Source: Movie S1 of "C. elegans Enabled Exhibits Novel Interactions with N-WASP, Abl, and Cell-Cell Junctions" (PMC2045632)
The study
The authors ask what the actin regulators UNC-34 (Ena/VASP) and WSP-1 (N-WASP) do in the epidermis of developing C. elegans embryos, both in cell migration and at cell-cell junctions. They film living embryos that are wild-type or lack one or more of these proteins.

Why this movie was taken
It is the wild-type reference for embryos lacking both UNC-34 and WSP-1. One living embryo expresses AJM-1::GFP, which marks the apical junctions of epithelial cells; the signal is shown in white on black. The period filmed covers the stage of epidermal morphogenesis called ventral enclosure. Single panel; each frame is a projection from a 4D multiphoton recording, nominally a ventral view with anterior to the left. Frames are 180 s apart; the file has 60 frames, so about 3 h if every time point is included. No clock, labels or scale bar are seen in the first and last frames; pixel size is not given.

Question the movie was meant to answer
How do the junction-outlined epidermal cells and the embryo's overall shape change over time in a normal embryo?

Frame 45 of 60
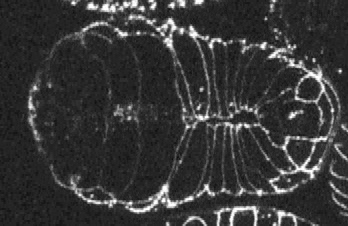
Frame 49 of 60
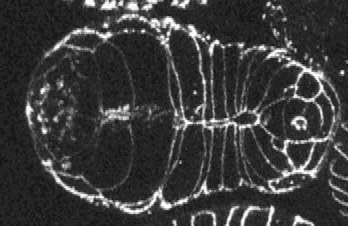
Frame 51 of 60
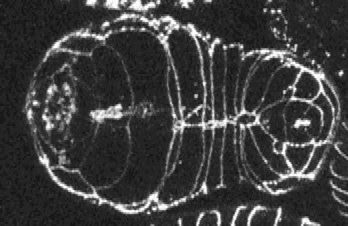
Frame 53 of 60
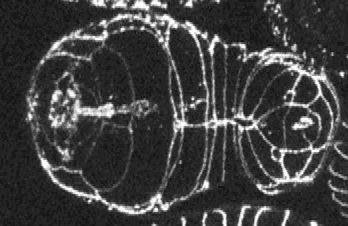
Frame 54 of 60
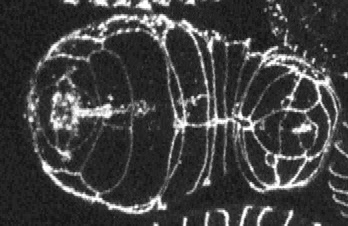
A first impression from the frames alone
A small loop persists at the leading-cell vertex, a candidate excretory pore site. Frames: a tiny loop or thickened vertex appears on the midline at the meeting point of the leading cells (about 43-48). It stays as a vertex while the seam forms, and resolves into a small lens or triangle between paired borders as the embryo rolls (57-60). It is separate from the oblique border discussed in the notes, which shifts relative to the surface; this vertex moves with the surface borders. Known: the excretory pore opens on the ventral midline behind the head, and its duct and pore cells carry AJM-1 junctions. Inference: the loop may be the pore cell's contact with the epidermis, or simply an unresolved multicellular vertex.

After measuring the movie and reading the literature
A junction ring where the worm's belly seals
As the skin of one normal worm embryo closed over its belly, a tiny ring of cell-junction protein formed on the midline behind the head; it may be the future excretory pore, a known organ, but no test in this film can identify it.

The tests that would name this structure, a duct/pore marker and z-slices, cannot be run on these data. The only other film able to show a lasting ring, S5 with UNC-34::GFP, shows a lens that shuts to a bright line instead.

When the epidermis closes ventrally, cells from left and right meet at the midline. In 1 of 1 wild-type AJM-1::GFP movies a small ring appears in one pair: two narrow strips, each bounded by two junction lines, ahead of a broad cell pair. The first reader placed it at a vertex; it sits between the strips. Faint granular signal lies there in frames 41-43, before the strips touch; by eye a ring with a dark centre is present from about 44-45 to 52. The site is about three times as bright as the flanking strips from frame 46. Saturation and repeated frames do not explain it. A ring score rises at the same time, but ordinary outlines beat it in several frames, it finds the ring only in about 45-51, and it does not resolve the hole in 53-58. Continuity there rests on position and brightness.

As the embryo rolls, the cluster opens into a transverse border, a small ring and a thick bright body. The far end of that body lies 7, 6, 10, 13 and 18 px from the transverse border in frames 53, 55, 57, 58 and 60. A short object running inward would do this; so could real movement over 20 min. The transverse border itself strays 1-8 px from the estimated surface midline, sometimes beyond reading error. The separate oblique border shifts far more and is deeper.

The likeliest reading is the forming excretory pore and duct, about 55%. Opened papers show canal, duct, pore and epidermis joined by ring-shaped AJM-1 junctions, with G2 and W as neighbours, and tube wrapping before the 1.5-fold stage. The cell names, the tube and the cause are inferred. A crowded vertex without a tube is the main rival. S2 and S3 cannot test either.

The text read and the supplement searches do not discuss the ring, yet Fig. 1A' shows it unlabelled in wild type, and Fig. 1F' marks a loop near the same place in a weak mutant as a sealing gap. Only the live timing in one embryo would be new, and papers I could not open may already show it. Real structure, probable known anatomy, modest interest.

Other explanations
1. Multicellular vertex or remodelling strip junction, no tube (about 27%). For: four strip borders converge within about 10 px; S5 shows a lens closing to a line; rings also occur at the posterior pocket. Against: a plain left-right contact explains the transverse border but not the extra small ring and thick body in 59-60. 2. Sealing gap (about 8%). For: closure stage at 42-46; a similar loop is marked as a gap in a weak mutant (Fig. 1F'). Against: signal stays concentrated there more than ten frames (over 30 min) after contact. 3. Ring round a cell corpse (about 3%). For: Fig. S6 legend reports UNC-34::GFP rings round corpses (picture not viewed). Against: it stays attached to both strips. 4. Projection overlap with deeper pharynx or gut signal (about 7%). Against: the oblique border leaves the surface by tens of pixels on rolling, the cluster does not; shallow deep signal may still contribute. Saturation and repeated frames: excluded.

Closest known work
Nearest, PMC4970718 (opened): AJM-1::GFP and ring junctions joining canal, duct, pore and epidermis, with G2 and W as neighbouring epidermis. Same marker and structure type; the junction data in the passages read are from embryos after enclosure to larvae. PMC5931541 (opened): duct and pore wrap with auto-junctions before 1.5-fold; no live enclosure film in the passages read. PMC7557474 (opened): review, pore is a wrapped surface cell. PMC12848578 (opened): duct/pore matrix from 1.5-fold; no enclosure-stage ring in the passages read. PMC10016700 (abstract only): rosettes at the earlier ventral cleft. Left as new, if the identity holds: only the live timing of the ring relative to strip closure, in one embryo. Remembered, not opened, so a lead only: Development papers of 2011 and 2014 on Notch/Ras in excretory tube formation and G1 delamination, which may already show this.

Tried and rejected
Automated ring score: times the rise in 45-51 but does not identify the ring; beaten by ordinary epidermal outlines in 41, 48, 50, 53-58 and off-target in 42-44, 52, 53, 59, 60. UNC-34::GFP strip brightness was too blunt (window maxima 95-124). Movie S2 as a negative: its epidermis retracts, so absence is uninformative. Movie S3: cytoplasmic reporter, dark holes rather than junctions. Saturation and repeated frames rejected.

